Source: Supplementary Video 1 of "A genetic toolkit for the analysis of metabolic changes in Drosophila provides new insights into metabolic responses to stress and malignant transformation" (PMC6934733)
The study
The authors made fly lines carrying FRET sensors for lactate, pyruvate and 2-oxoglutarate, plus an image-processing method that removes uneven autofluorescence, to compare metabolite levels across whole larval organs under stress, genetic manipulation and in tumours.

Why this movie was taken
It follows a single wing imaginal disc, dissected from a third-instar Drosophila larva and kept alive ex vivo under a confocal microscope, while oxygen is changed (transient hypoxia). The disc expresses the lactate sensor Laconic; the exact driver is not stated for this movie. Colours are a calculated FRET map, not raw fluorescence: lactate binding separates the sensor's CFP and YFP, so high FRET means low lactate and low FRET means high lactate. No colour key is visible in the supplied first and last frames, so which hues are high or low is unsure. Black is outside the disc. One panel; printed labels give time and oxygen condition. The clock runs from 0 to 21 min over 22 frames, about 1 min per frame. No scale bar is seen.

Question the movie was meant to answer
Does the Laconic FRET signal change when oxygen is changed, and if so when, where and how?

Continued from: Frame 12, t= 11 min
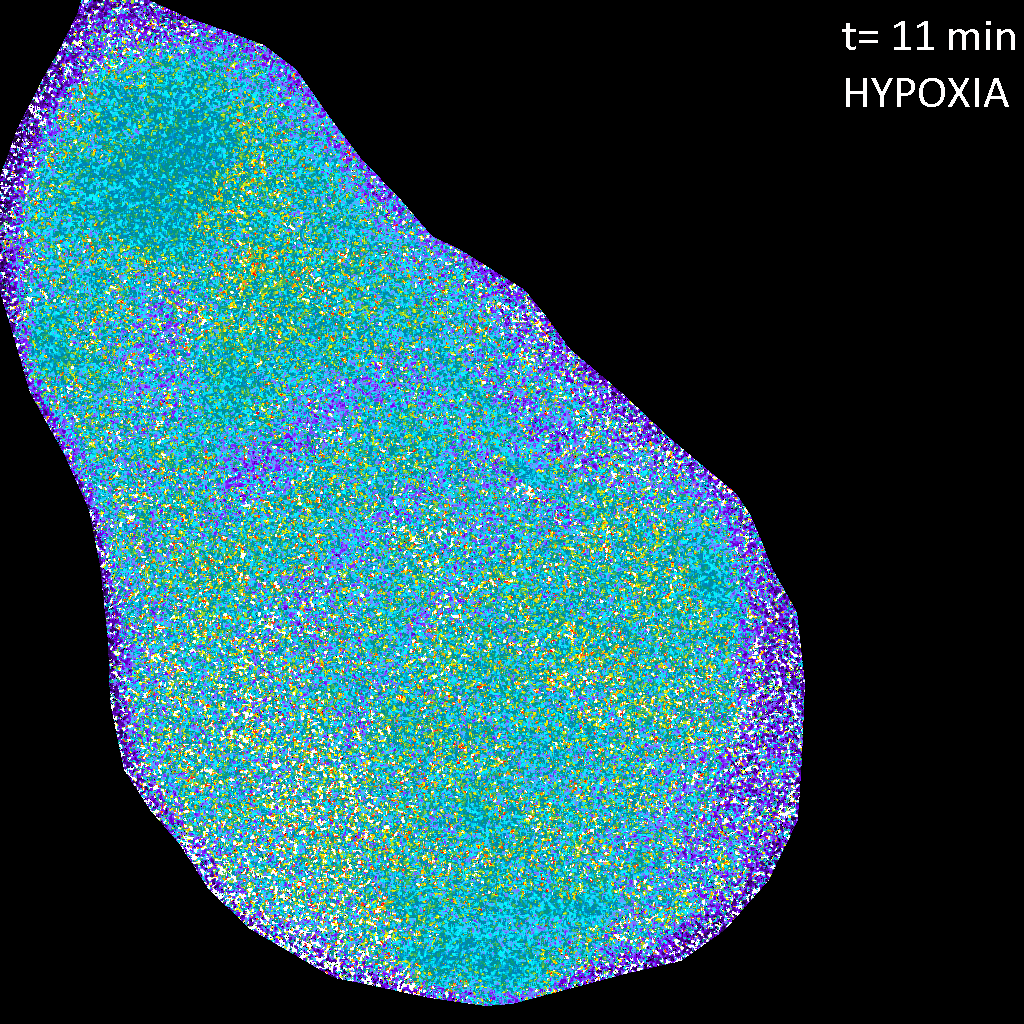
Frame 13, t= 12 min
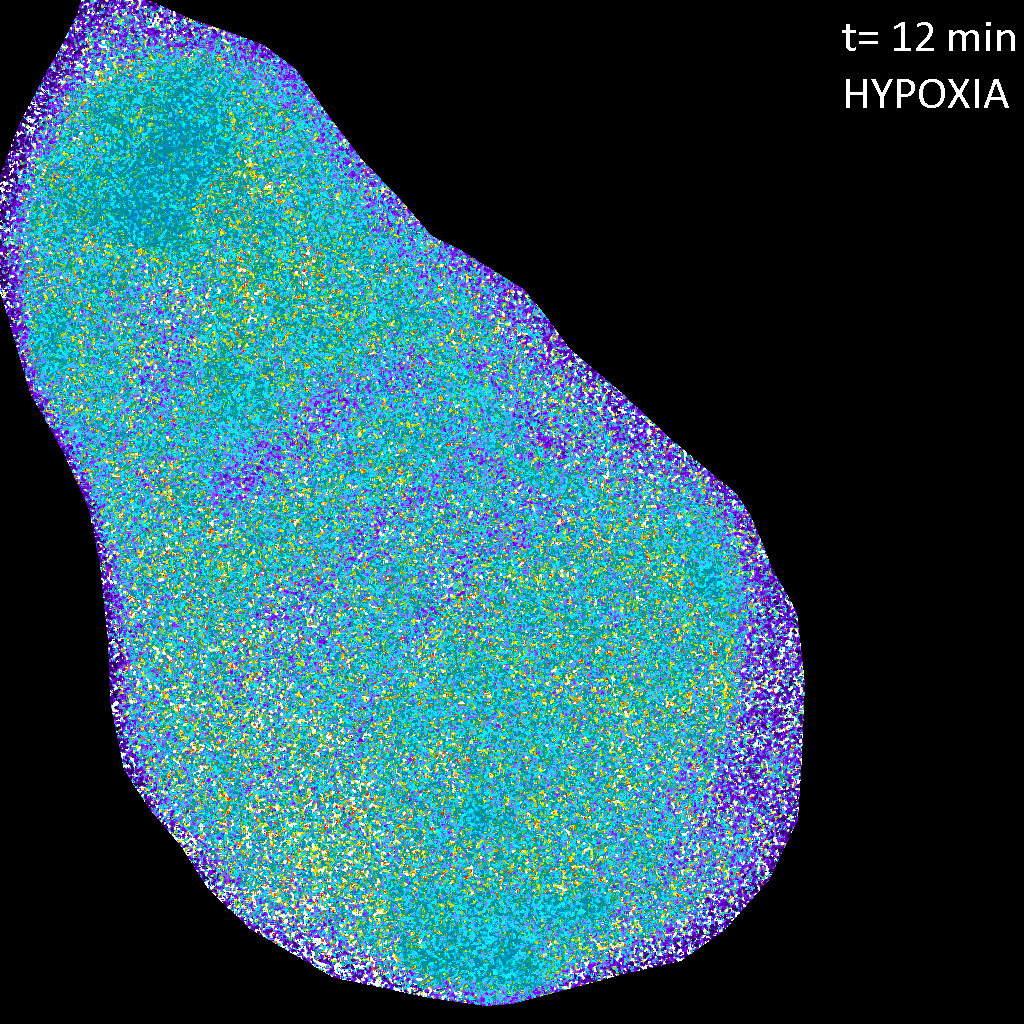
The disc's hypoxic shift continues into a seventh minute in the pouch while the hinge levels off. Laconic FRET falls clearly in the central and outer pouch, and values near the low end extend in arcs from the hinge into the upper pouch. The proximal hinge and its oblique band hardly move. The inner lower pouch still shows scattered high values, but these are about half as common as in normoxia, so its cells have responded too. The rim is at its lowest so far.

Lactate is probably near a new balance between production and removal in the hinge, while pouch cells are still accumulating it. The difference between the two regions is therefore narrowing, which suggests a delay in the pouch rather than an inability to respond.

Slow YFP bleaching could also give a one-way drift, but the steady normoxic baseline and the abrupt start in the first hypoxic frame argue against it. Reversal on reoxygenation would argue further, though it would not exclude a pH effect.

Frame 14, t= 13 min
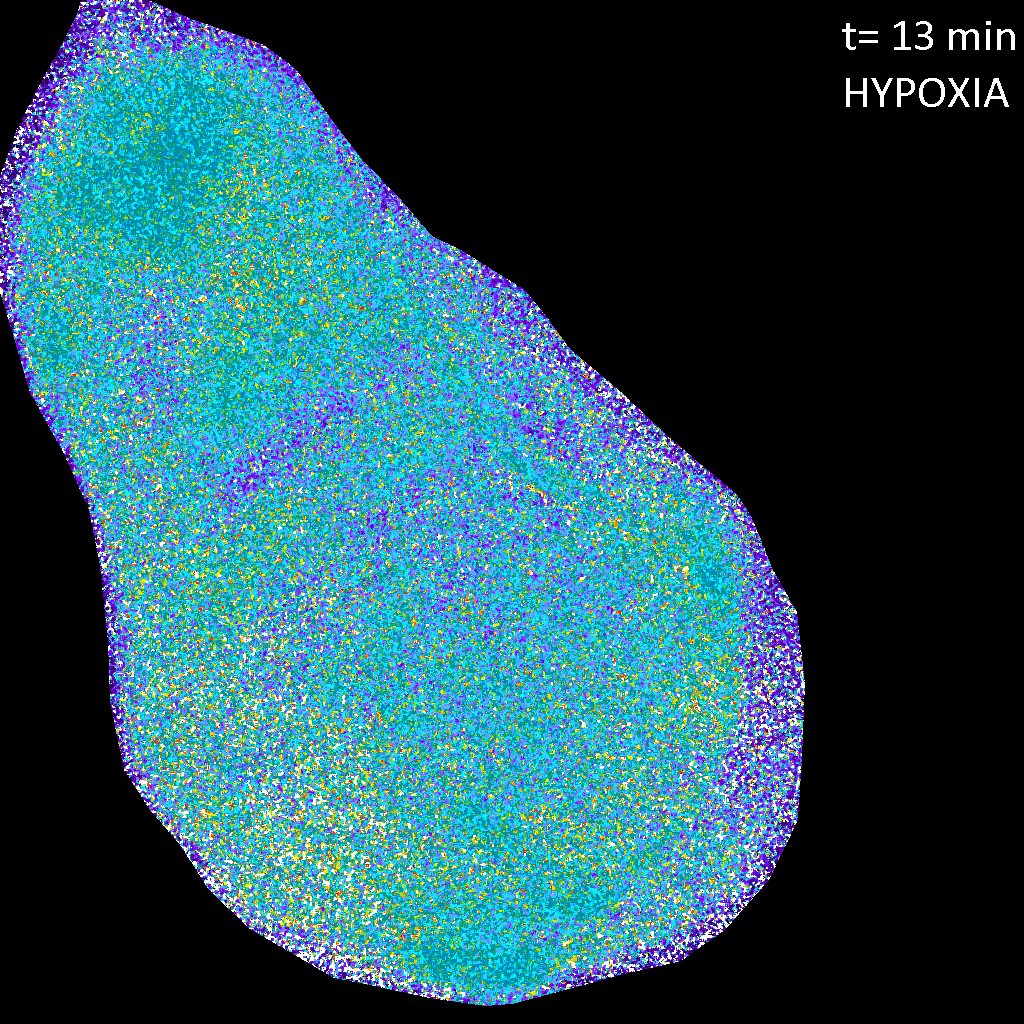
The pouch cells reach their lowest Laconic FRET so far in the eighth hypoxic minute, while the disc's periphery begins to move back. FRET falls again across the upper, central and outer pouch, which now stands out as a low oval. In contrast it rises along the rim, in tissue just inside the outer margin and in the inner lower pouch. The hinge and presumed notum core change little.

Pouch cells are probably still gaining lactate. The early reversal at the edge, while the frame is still marked as hypoxic, could mean that oxygen is already returning to the medium and reaching exposed cells first, or that marginal cells export lactate fastest. A small change in focus or position could contribute, because rim ratios are the least reliable, but the rise appears on several sides of the disc. This single frame cannot decide between them.

The oblique hinge band keeps its low level and its line, which again fits a fixed fold better than changing local lactate.

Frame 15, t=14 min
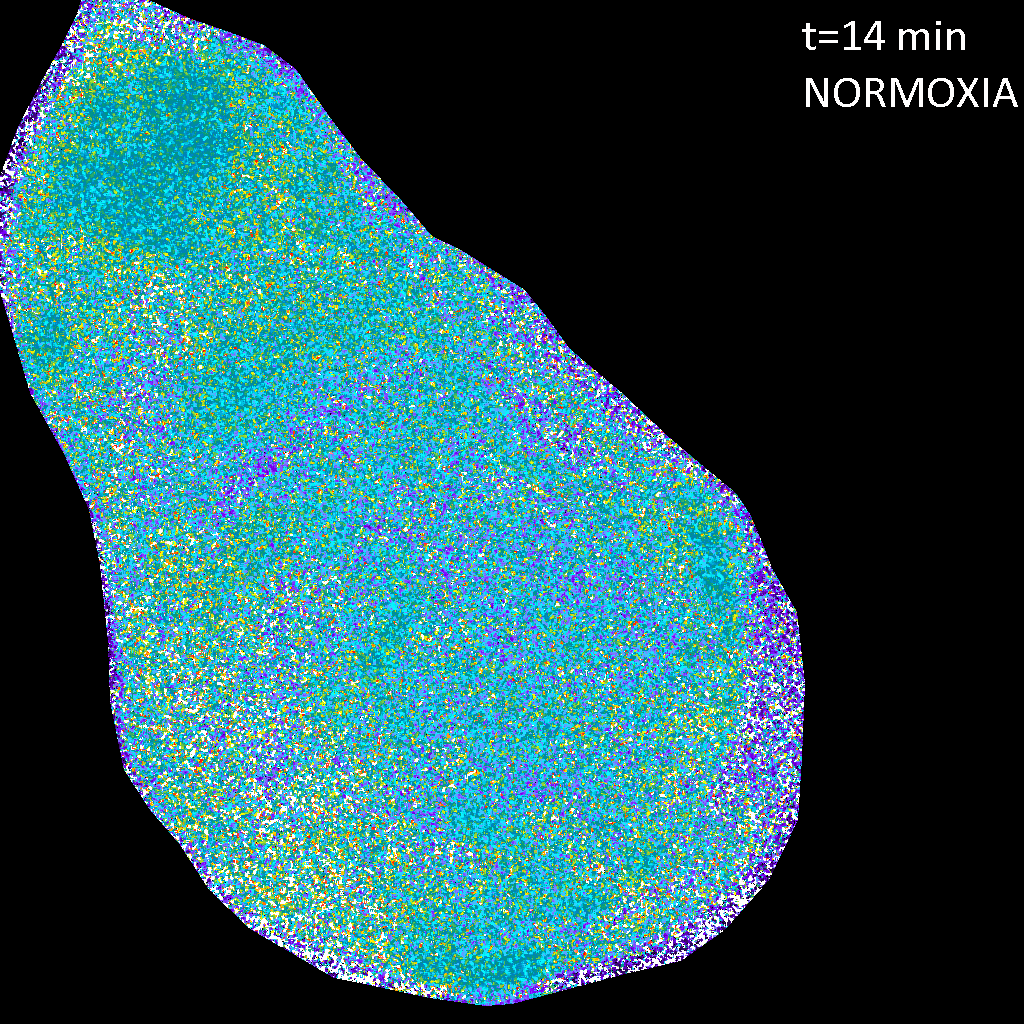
The disc's cells extend the reversal that appeared at the margin a minute ago, as the first reoxygenated frame brings a strong rise in Laconic FRET along the rim and a smaller one in the hinge and upper pouch. The central and outer pouch do not yet recover: they stay at their hypoxic low. The presumed notum core barely changes. Recovery therefore appears to run from the edge inward and from hinge toward pouch.

Lactate is probably falling first where oxygen returns soonest: the respiratory chain reoxidises NADH, so lactate dehydrogenase can turn lactate back to pyruvate for mitochondria, while export continues. Pouch cells may regain oxygen later or clear lactate more slowly, mirroring their late response to hypoxia.

Irreversible YFP bleaching does not predict this reversal, so it now looks less likely, but pH recovery could still mimic it. The rim's rise is partly a spread of values in both directions, so the hinge is the safer evidence. The hinge band is weakening from its lower level. The reversal needs to last.

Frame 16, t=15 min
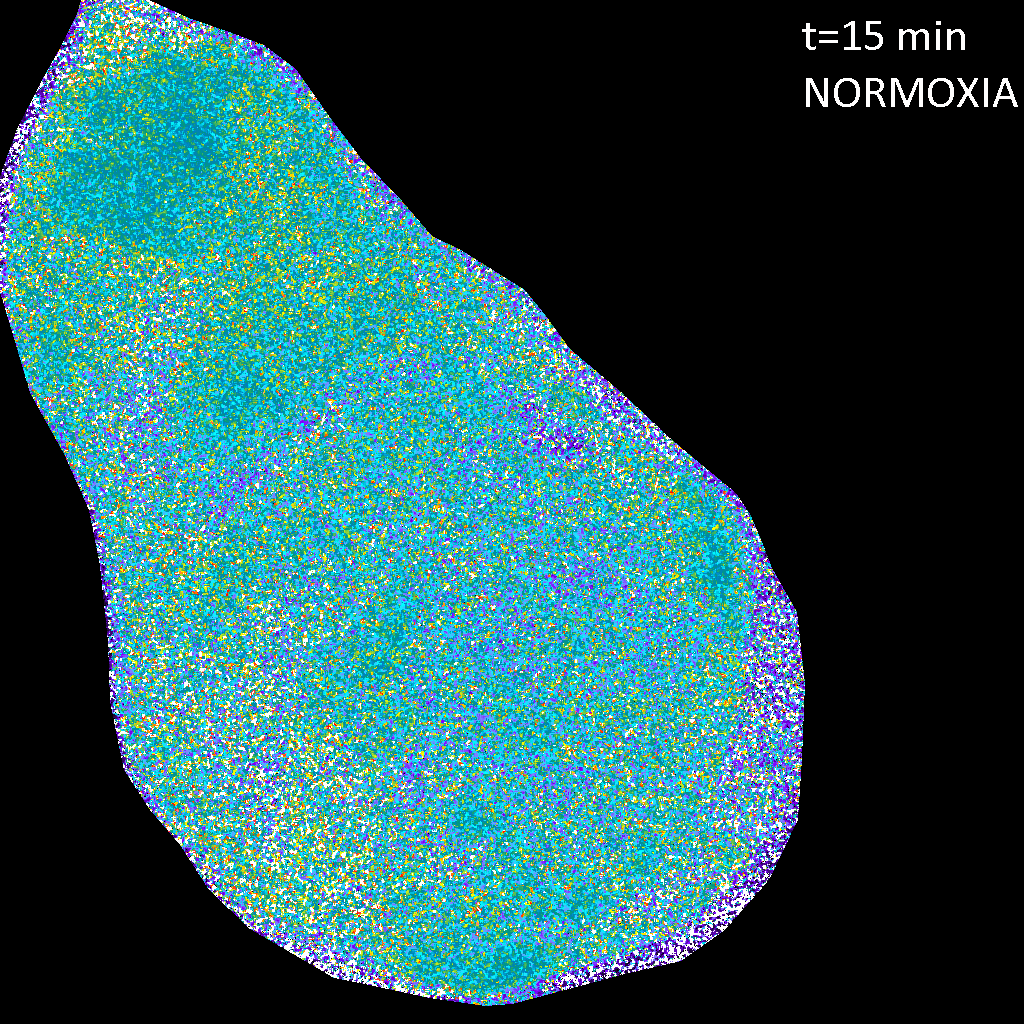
The disc's cells continue to reverse their hypoxic shift in a second reoxygenated minute, and the reversal now reaches the whole pouch. Laconic FRET rises clearly in the hinge, its oblique band and the presumed notum surround, and more modestly in the central and outer pouch, which had not moved a minute ago. The notum core stays largely uniform.

Lactate is probably falling through much of the epithelium as respiration reoxidises NADH, pyruvate enters mitochondria again and export continues. The pouch's delay could reflect slower oxygen return or lactate clearance. Recovery in the interior is no faster than the first minutes of build-up, and pH recovery could contribute.

Recovery is incomplete: the pouch remains low, and a small area near the outer hinge margin does not join in. That exception was already low in normoxia, so it is probably local, perhaps a fold or weak sensor signal, rather than renewed lactate production.

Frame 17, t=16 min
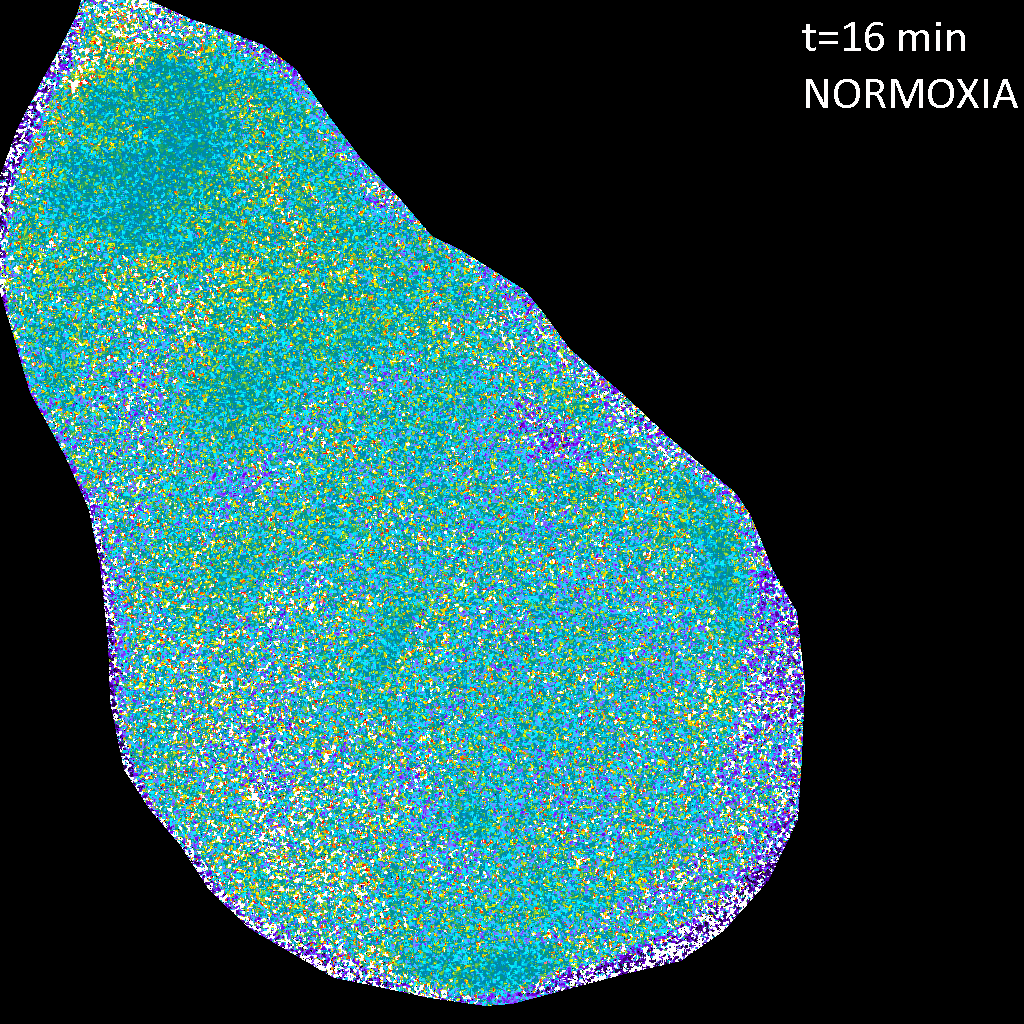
The disc's cells extend their recovery into a third reoxygenated minute, mainly in the presumed notum surround and the pouch, including its lagging central part. Laconic FRET rises there, while the rim and the notum core hardly change. The hinge gains a little more.

Pouch cells are probably still losing lactate through oxidation and export, later than proximal tissue. Three minutes of reversal that tracks oxygen makes flicker an unlikely explanation, though pH recovery would follow the same course. The return is partial so far: the disc's median FRET has regained only about two fifths of its hypoxic fall.

The inner lower pouch has stopped moving and stays well below its normoxic level, its values no more scattered than a minute ago. The small exception near the outer hinge margin stays in place and low, which fits a fixed local feature.

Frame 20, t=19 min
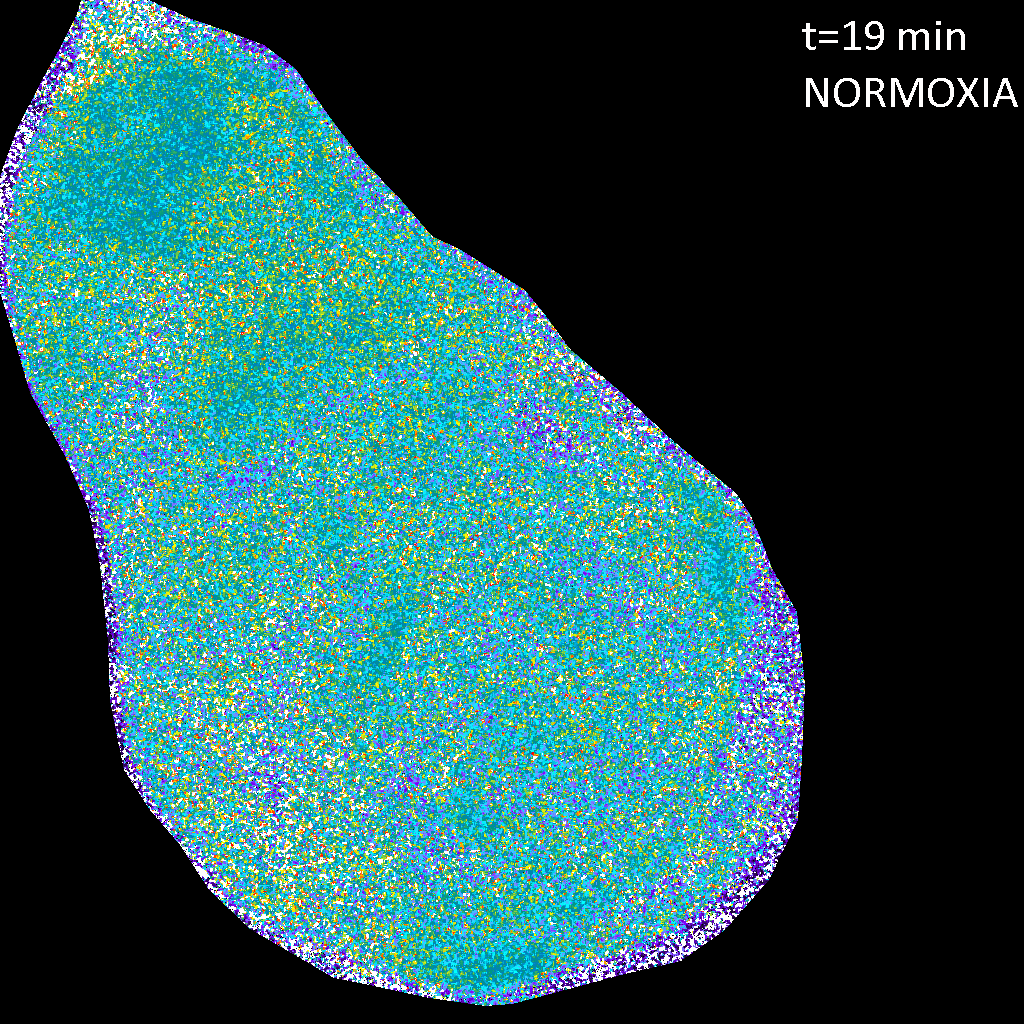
The disc's cells settle over these three reoxygenated minutes, so recovery has stopped rather than finished. Laconic FRET is level across the whole disc from 17 to 19 min, after regaining only about two fifths of its hypoxic fall: roughly half in the proximal hinge, but about a third in the pouch.

Production and removal of lactate probably match again, but at a different setting from before hypoxia. Lactate may remain raised because cells keep a more glycolytic balance, because export or oxidation is limited, or because oxygen in the chamber has not fully returned. A lasting pH change or a small change in focus could also hold the ratio down. Gradual bleaching explains it poorly, since FRET did not fall in normoxia and does not fall now. FRET is not linear with lactate, so these fractions are not fractions of lactate cleared.

The presumed notum core and the inner lower pouch show no sustained change. The oblique hinge band remains slightly low on its old line and the outer hinge exception stays put, which supports fixed fold or signal effects.

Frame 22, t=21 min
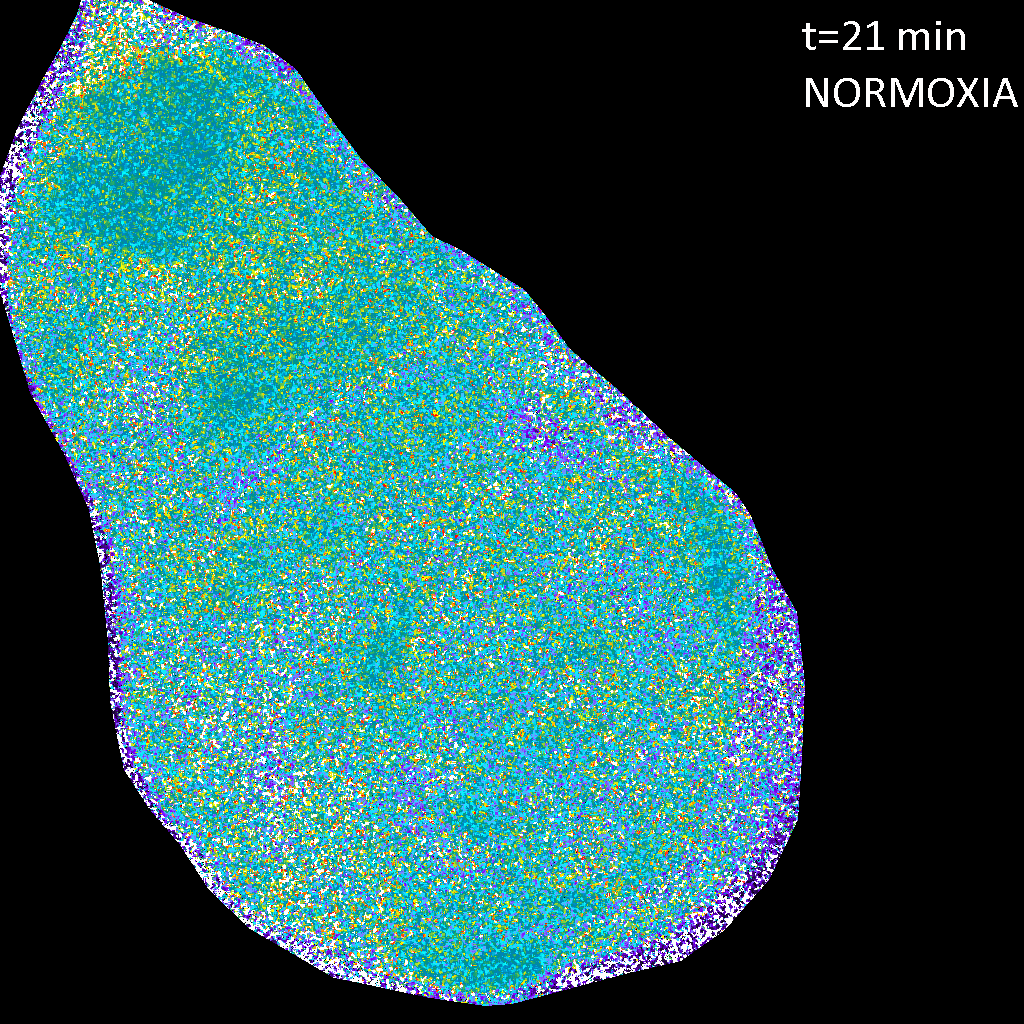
The disc's cells stay at their post-hypoxic balance to the end of the movie, with no Laconic FRET shift over these two minutes. FRET remains well below its starting level, most clearly in the pouch, with no sign of further climb in the six minutes since 16 min. The presumed notum core and outer hinge exception persist in steady normoxia, as they did at the start, which suggests stable regional or signal differences rather than leftover hypoxic lactate in those places.

Production therefore probably matches oxidation and export again, but not at the resting point. Over the whole movie, FRET fell from the first hypoxic minute, early at the rim and hinge and later in the central and outer pouch, and regained only about two fifths of that fall within three minutes of reoxygenation before stopping. That speed fits redox control of existing lactate dehydrogenase, but pH effects remain possible. One disc cannot show whether the regional order or the incomplete return is general.

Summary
The wing disc's cells balance lactate production against oxidation and export, and Laconic reports that balance. Through 5 min of normoxia the disc held a stable regional pattern beneath fine ratio noise, with no fall in FRET. From the first hypoxic frame at 6 min, Laconic FRET fell across the disc, to a median about 9% of the displayed scale lower by 12–13 min. The rim and hinge fell early, and the hinge was nearly level by 11–12 min. The central and outer pouch lagged by about three to four minutes and were lowest at 13–14 min. The presumed notum core changed little. The rim began to recover at 13 min, still labelled hypoxia, followed by the hinge at 14 min and the central and outer pouch at 15–16 min. FRET then stayed level from 16 to 21 min, having regained only about two fifths of its fall.

Slowed respiration probably left NADH for existing lactate dehydrogenase, so lactate accumulated; reoxygenation then partly restored pyruvate oxidation and lactate clearance. Minutes are probably too short for induced transcription to explain this.

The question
Yes, Laconic FRET changes with oxygen in this disc: compare 5 min with 6, 8 and 12 min for the fall, then 16 and 21 min for a partial return. Onset is within one frame of the hypoxia label and is two to three times any normoxic minute-to-minute step. The return is under half: roughly half in the proximal hinge, about a third in the pouch.

The direction is probably toward low FRET, meaning more lactate, because the display scale starts at the blank background value and the disc moves toward that end. No key proves it. The same group reports that hypoxia raised lactate almost immediately in larval tissue ex vivo and that reoxygenation lowered it at once (PMC10562930). FRET is not calibrated to lactate, pH could contribute, and one disc without an oxygen-constant control cannot establish a regional order.

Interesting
1. Central and outer pouch cells respond and recover later than hinge and rim. Oxygen may leave and re-enter the pouch more slowly, or lactate export and enzyme levels may differ. The edge's return before the normoxia label suggests that exposed cells sense the medium first, unless it reflects movement. Confidence is moderate for the delay in this disc, low for its cause. Test: regional time courses in many discs with an oxygen probe, a lactate-insensitive Laconic control, a pH sensor, and lactate dehydrogenase or transporter knockdown.

2. Recovery stops well short of the starting level. This could mean a lasting glycolytic setting, retained lactate, incomplete oxygen return, a pH change or a focus change. Steady bleaching fits poorly, because FRET was flat before hypoxia and flat afterward. Confidence is high for the difference, low for any cause. Test: longer recovery, repeated hypoxia, and equally imaged normoxic discs.

3. A rapid lactate response here would contrast with whole late third-instar larvae, whose lactate did not rise after six hours at 4% oxygen (PMC3561118), and with low lactate dehydrogenase expression in normal discs (PMC10312709). Isolated tissue, different timing or export into haemolymph could explain the contrast. Confidence is low, since stage, oxygen level and assay all differ. Test: lactate assays on discs and medium over minutes to hours of matched hypoxia.

4. The notum core and oblique hinge band stay in place throughout. Folding, depth or sensor abundance probably explains much of this, but a regional metabolic difference is possible in the core. Confidence is moderate that both are fixed features, low about metabolism. Test: raw CFP and YFP stacks, tissue markers, and saturating or depleting lactate to calibrate each region.

